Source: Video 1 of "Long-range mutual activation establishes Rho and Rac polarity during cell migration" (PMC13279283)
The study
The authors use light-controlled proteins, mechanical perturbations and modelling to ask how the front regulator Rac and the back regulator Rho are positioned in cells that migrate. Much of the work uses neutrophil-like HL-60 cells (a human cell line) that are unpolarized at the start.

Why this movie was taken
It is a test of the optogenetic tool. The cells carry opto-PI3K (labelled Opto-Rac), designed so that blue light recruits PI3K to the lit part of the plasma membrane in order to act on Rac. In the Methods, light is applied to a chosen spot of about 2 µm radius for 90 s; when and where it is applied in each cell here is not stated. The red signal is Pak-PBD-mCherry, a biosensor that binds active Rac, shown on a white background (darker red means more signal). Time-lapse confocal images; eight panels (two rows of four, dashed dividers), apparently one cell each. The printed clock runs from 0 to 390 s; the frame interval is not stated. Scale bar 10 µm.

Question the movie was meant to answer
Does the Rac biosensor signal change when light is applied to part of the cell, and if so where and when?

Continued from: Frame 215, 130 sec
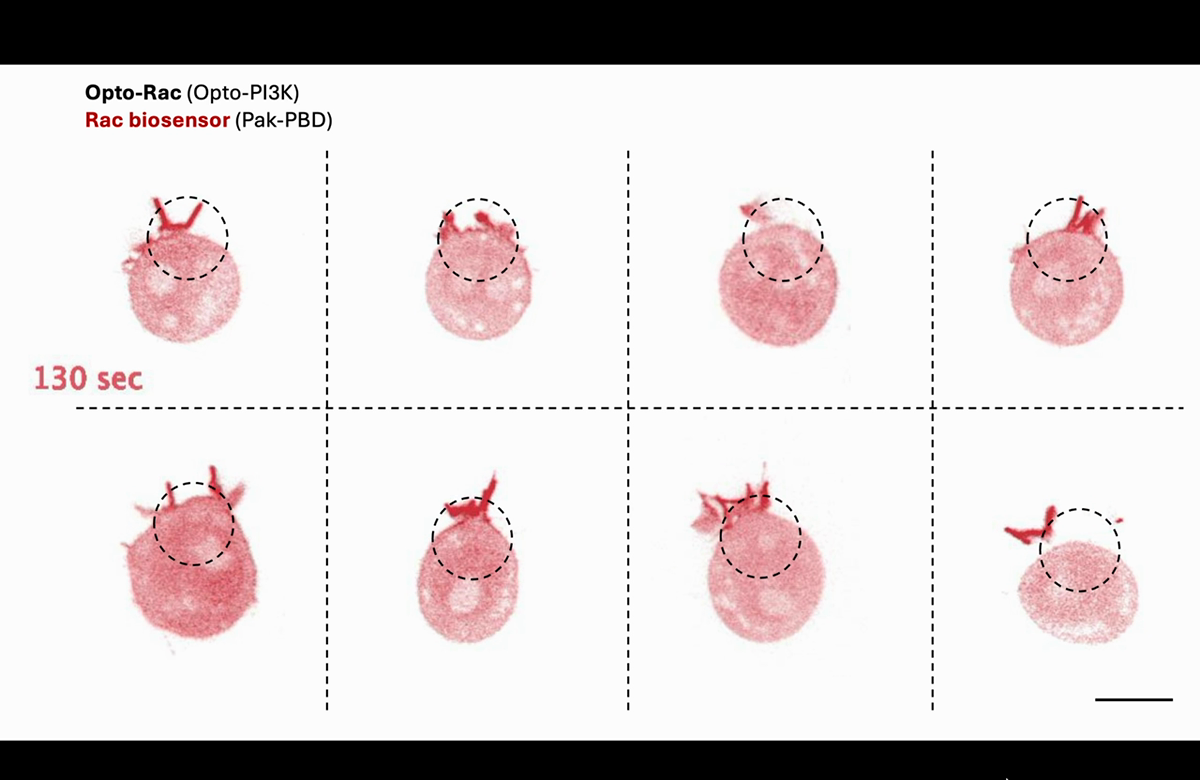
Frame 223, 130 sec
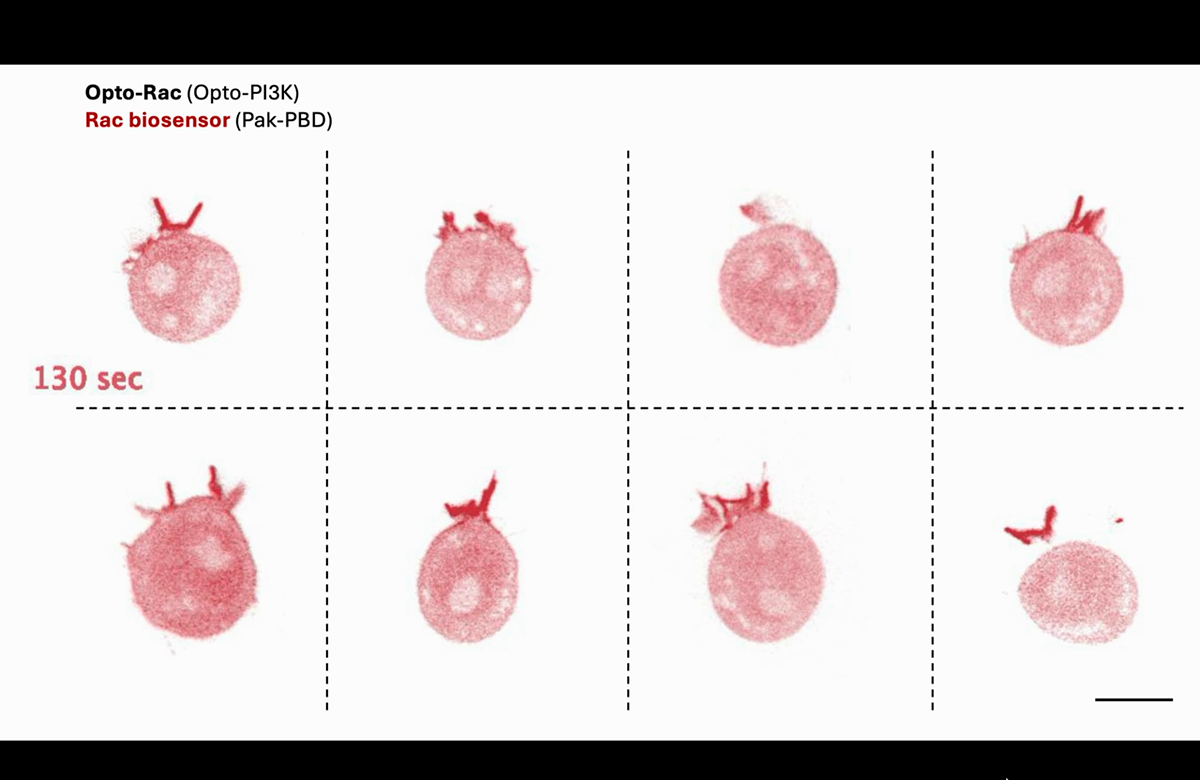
The cells have not changed, because the clock still reads 130 sec and every Pak-PBD-rich arm, ruffle and sheet is where it was. What is new is that the circles are gone. They marked the cells from 40 to 130 sec, exactly the 90 s light period in the Methods, so they very probably show when the light was on, and local PI3K recruitment should now be ending.

This starts a test of memory. Without light, opto-PI3K should leave the membrane, PTEN and SHIP phosphatases should remove PIP3, and GAPs should switch Rac off. If Rac depends on continued input, Pak-PBD should fade from these protrusions, with a lag set by the slowest of those steps. If feedback between Rac, PIP3 and actin sustains a front, sensor-rich ruffles should persist on the same side. Given how quickly single ruffles turn over, the loss of one would not count, only loss of activity across the whole formerly circled side.

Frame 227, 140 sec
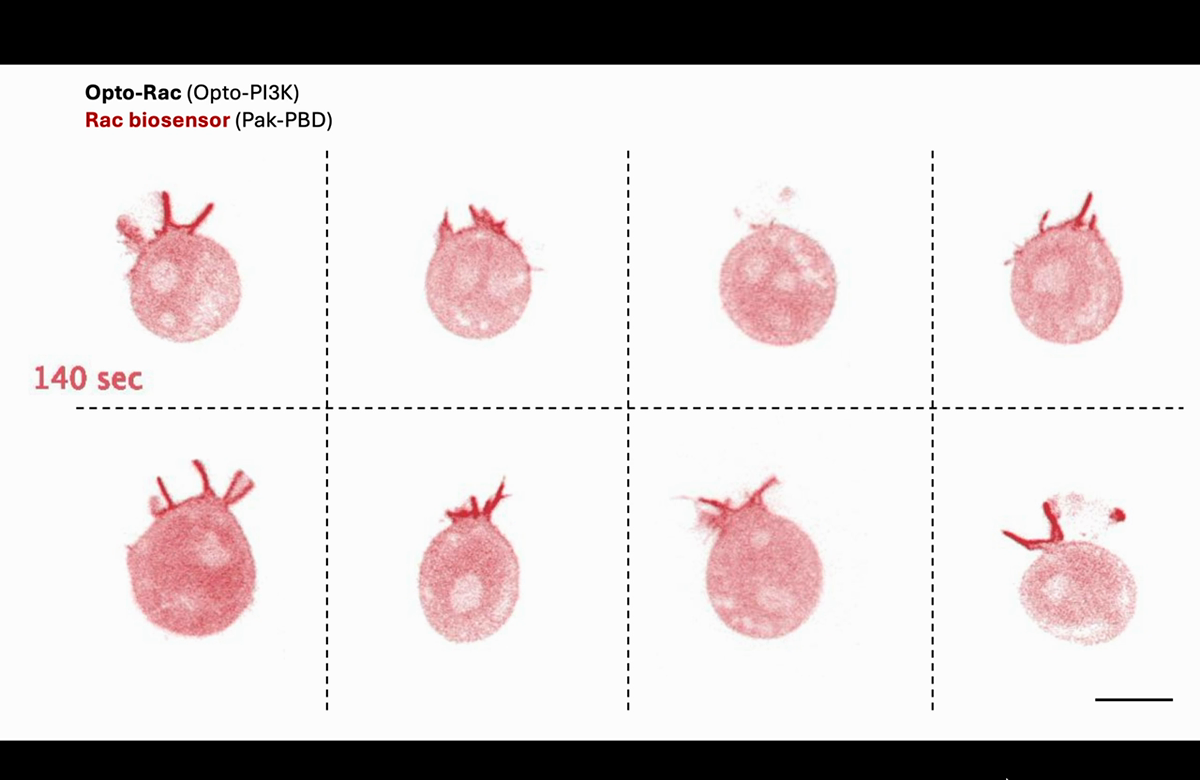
Rac activity outlasts the light by at least 10 s, since seven of the eight cells still hold Pak-PBD-rich protrusions on the formerly lit side, and taken together these are larger than at 130 s. That delay is expected, because opto-PI3K must leave the membrane, PIP3 must be degraded and Rac must hydrolyse its GTP, so it does not yet show self-sustaining memory.

There is no general decline yet. The third top-row cell has its sheet reduced to faint fragments, and dense folds thin to separate spikes in the fourth top-row cell and the second and third lower cells, but ordinary ruffle turnover and sheets leaving the confocal plane would do the same. Other cells are still building: the lower-left cell adds a tall spike and a paddle, and the first top-row cell gains a sensor-rich tuft on its flank.

The last lower cell's detached piece now joins the body, with a faint haze arching from it to a dense outlying spot. This supports the out-of-plane reading, and suggests that many "arms" are optical slices through curved sheets.

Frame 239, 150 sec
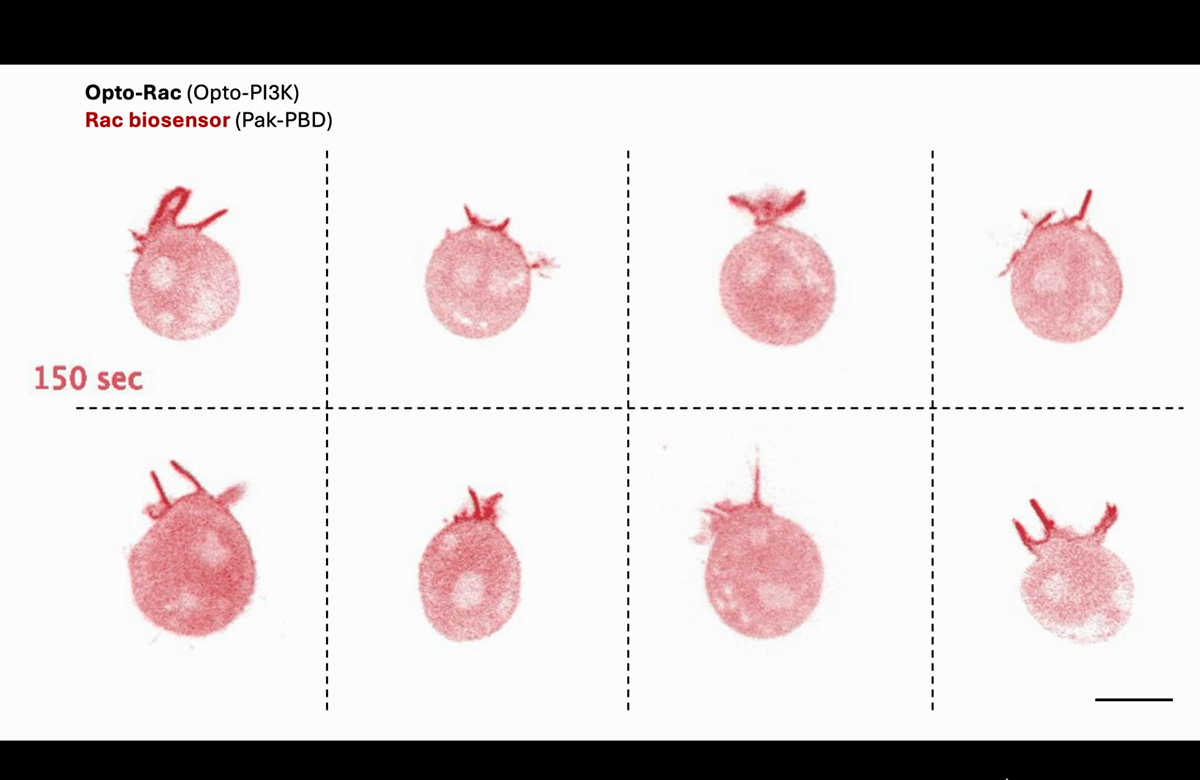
All eight cells still hold active Rac on the formerly lit side 20 s after the light went off. The third top-row cell turns its faint fragments into a dense, Pak-PBD-rich fan on a narrow base, its strongest response so far. The fan may be newly assembled, or a curved sheet that has swept into the confocal plane.

Elsewhere, activity is being redistributed. The second top-row cell's folds shrink while a flank ruffle grows, and the fourth top-row cell spreads ruffles down its flank. The third lower cell swaps its branches for a thin spike above low folds, and the last lower cell's outlying spot gives way to a rooted arm. Residual PIP3 could let Rac activity wander beyond the old input, but similar spread occurred under light. The published opto-PI3K for HL-60 cells uses the iLID light switch (PMC10553818), whose partner leaves the membrane with a half-time of about 20 s in HeLa cells (PMC10393062). If the same switch is used here, much of the tool could still be bound, so this is not yet evidence of memory.

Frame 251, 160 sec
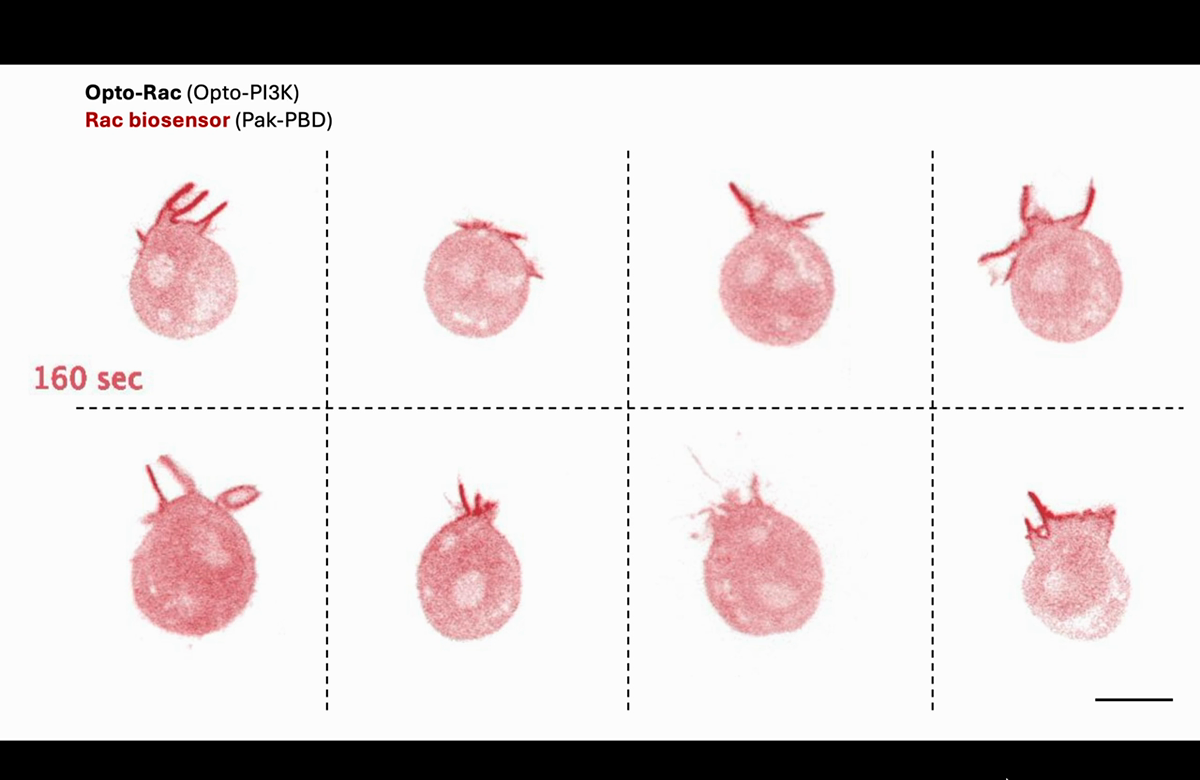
Thirty seconds after the light ended, the cells are diverging: some still build Rac-rich protrusions while others let them shrink. The last lower cell goes furthest. The concave membrane between its arms fills out into a broad, cytoplasm-filled lobe on a narrower waist, with Pak-PBD lining its nearly flat leading edge. Branched actin probably now pushes that whole edge together, more like a pseudopod than isolated ruffles, although a change in the optical slice could contribute. The fourth top-row cell also adds long arms on a raised base and along its flank, and the third swaps its fan for two arms on a cone of cytoplasm.

By contrast, the second top-row cell's folds flatten into a low band, and the third lower cell's tall spike shortens among faint wisps. Residual PIP3 may be running down at different rates, or feedback may sustain only some sites. The lower-left cell's paddle becomes a pale-centred loop, consistent with a slice through a curved sheet.

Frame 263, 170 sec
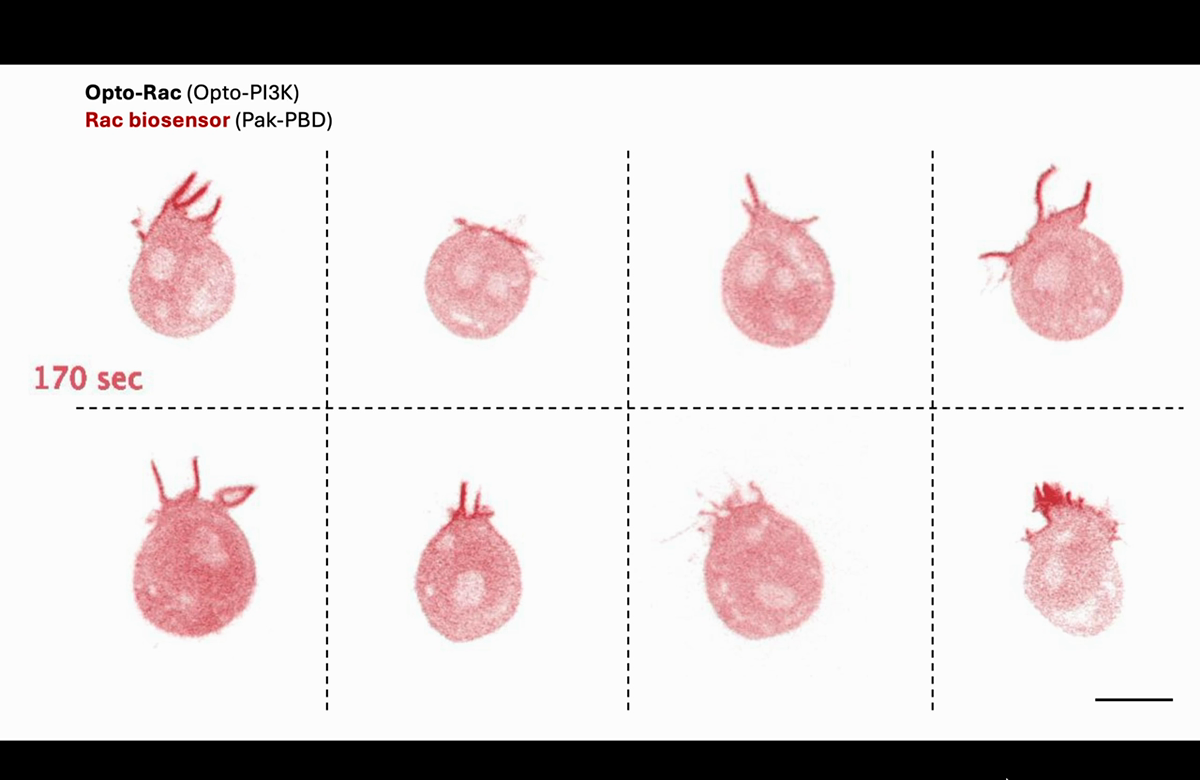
Forty seconds after the light ended, Rac activity is still confined mainly to the formerly lit side, and cytoplasm is filling in behind it in several cells. In the fourth top-row cell, the membrane between the two tall arms rises into a cytoplasm-filled cone as Pak-PBD along its base thins. The first and third top-row cells and the second lower cell also taper toward their protrusions. Branched actin probably widens the bases while internal pressure moves cytoplasm in, though a shifted optical slice could contribute.

The last lower cell keeps its lobe, which reaches several micrometres beyond the pre-light edge, but the activity on it is no longer even: within 10 s, Pak-PBD gathers in a dense tuft at one corner, leaving short spikes elsewhere, and the waist is less marked.

Peripheral sites are weakening elsewhere. The second top-row cell's flank ruffle fades to wisps beside a surviving band, and the third lower cell loses its tall spike. Persistence on one side hints at feedback, but lingering PIP3 remains possible.

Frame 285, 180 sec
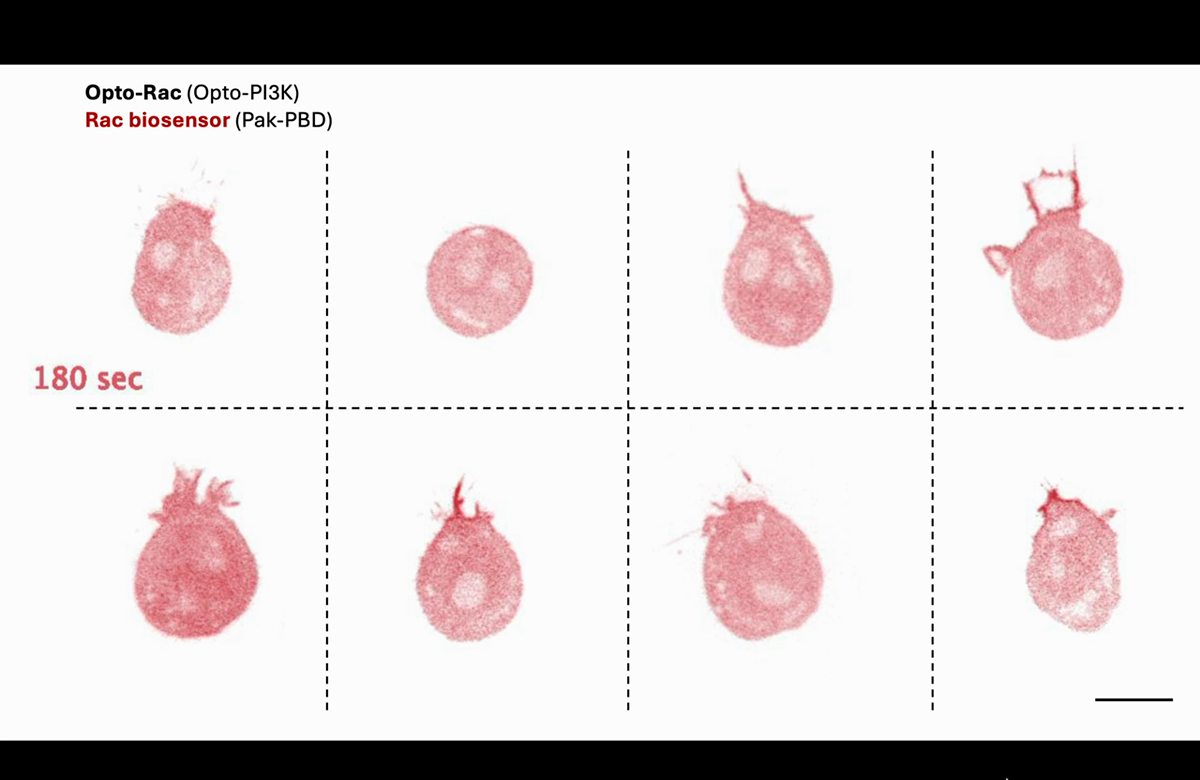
Fifty seconds after the light ended, Rac activity is switching off in at least one cell, the clearest sign yet that it depends on PI3K input. The second top-row cell loses its whole Pak-PBD band and is nearly round again, with only a faint rim. PIP3 loss and GTP hydrolysis on Rac probably stop new actin branching while old branches disassemble, although ruffles could remain above or below this plane.

The last lower cell's tuft shrinks to one corner. The first top-row cell still holds one dense arm through most of the 180 s display, then swaps it for wisps just before the clock turns to 190 s, while a broad cytoplasm-filled lobe remains, so cell shape outlasts the sensor-rich folds.

Other cells keep remodelling. In the fourth top-row cell, the two arms become joined at their tips and the flank arm becomes a loop, probably slices through curved or cup-like ruffles. The lower-left cell also keeps its thin arms at 180 s, then replaces them with broader, paler folds as the clock is about to turn.

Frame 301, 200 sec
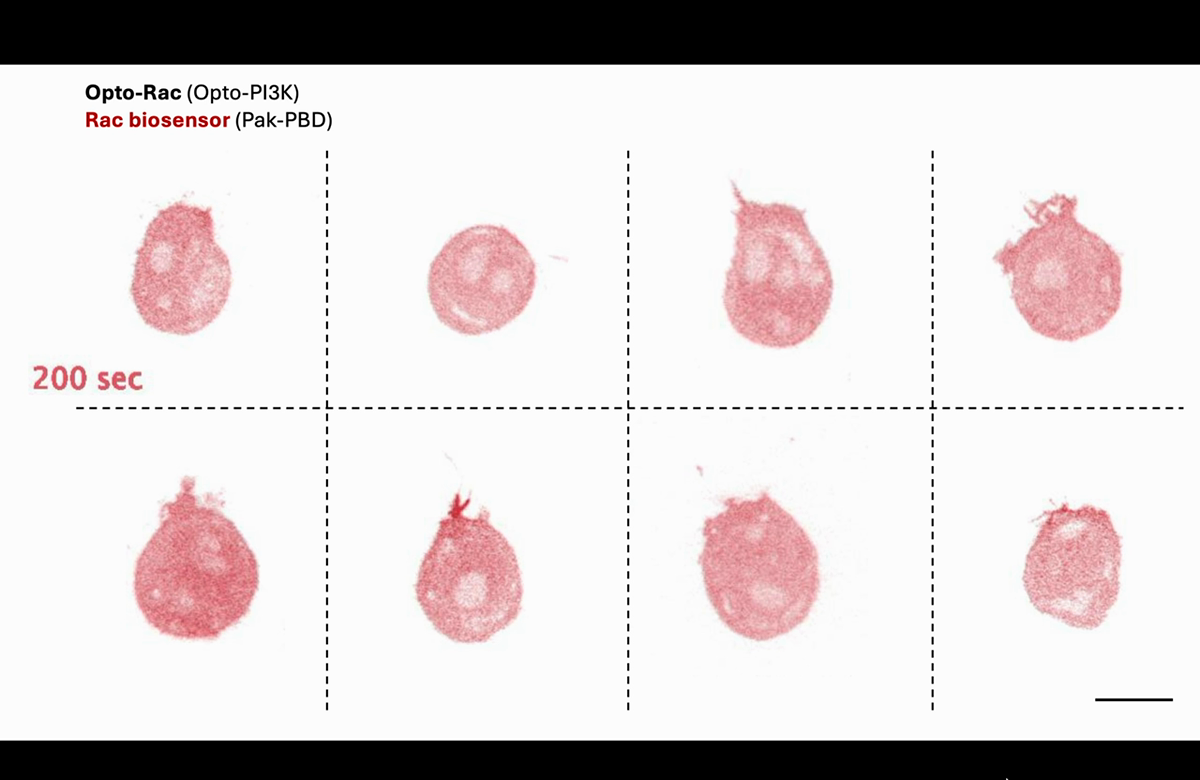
Seventy seconds after the light ended, Rac activity is running down across most cells, not just in one. The second top-row cell stays round with no sensor-rich rim for another 20 s, which supports true shut-off over a ruffle briefly leaving the plane. In the fourth top-row cell, the tall Pak-PBD-rich loop shrinks and pales by 190 s, then crumples into low folds, while its flank loop becomes a stub. The lower-left cell's broad folds reduce to a knobbed projection and small tufts, and the third lower cell's long spikes give way to low bumps. With less PIP3 to sustain Rac, branched actin probably disassembles faster than it is replaced, letting membrane tension pull the folds back.

Decay is uneven. The second lower cell keeps a short, dense tuft, and the last lower cell's corner tuft disperses into a thin band, then small ruffles. The first and third top-row cells keep cytoplasm-filled lobes although their edges hold little extra sensor, so shape again recovers more slowly than Rac.

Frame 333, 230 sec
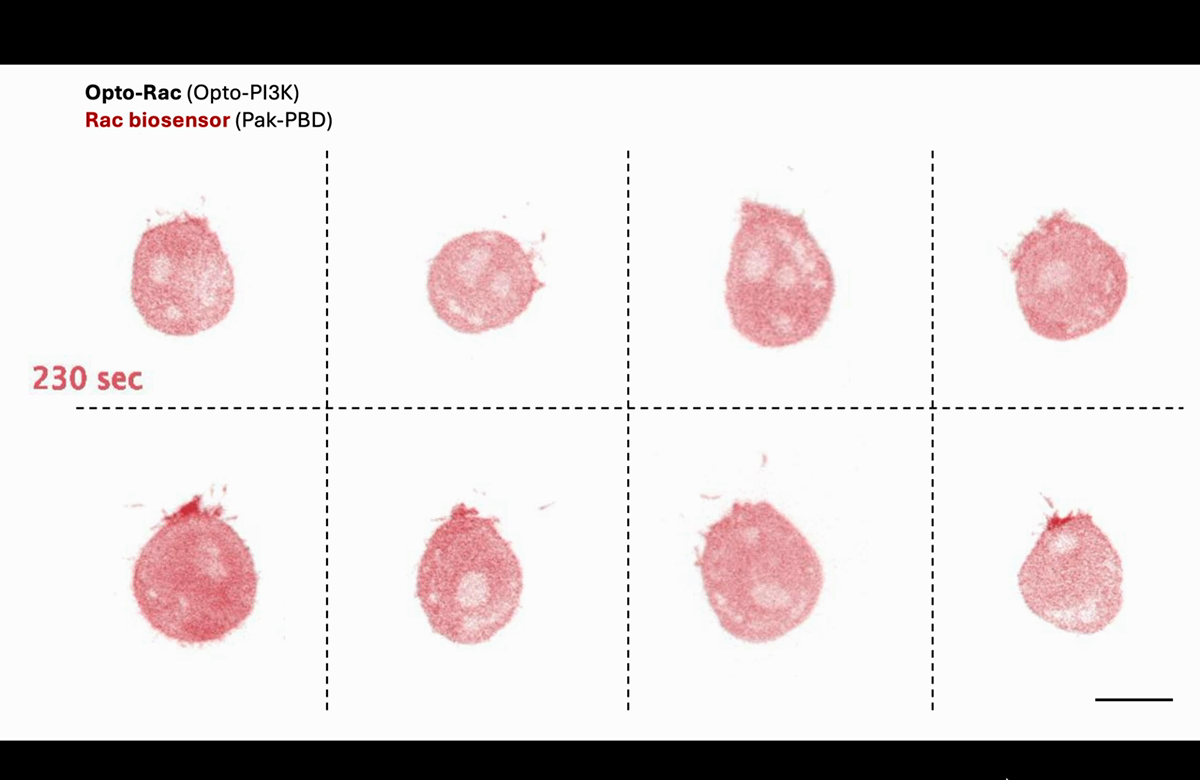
Rac activity is now low in most cells, with in-plane sensor-rich protrusions together less than a tenth of their maximum, but it does not fall smoothly: two cells briefly raise it again 80 to 100 s after light-off. The last lower cell strengthens its thin Pak-PBD band into a dense cortical cap by 220 s, then concentrates it in one corner tuft by 230 s. The lower-left cell exchanges its knobbed projection for a broad, dense patch with short spikes.

Decaying PIP3 alone should not produce even a small rebound, so endogenous feedback may be re-exciting membrane still biased by the earlier input. Fading inhibition is another possibility: in latrunculin-treated HL-60 cells, the Rac response to a second PI3K pulse recovers with a half-time near 90 s (PMC10553818). Collapsing folds could also compact the sensor, and spontaneous bursts occurred before light.

Other cells keep relaxing. The fourth top-row cell's folds sink to low tufts, the second lower cell's dense tuft becomes a paler cap, and the first top-row cell's lobe rounds up. The third top-row cell loses its spike but keeps its tapered shape. The second top-row cell grows only small flank spikes, with little extra sensor.

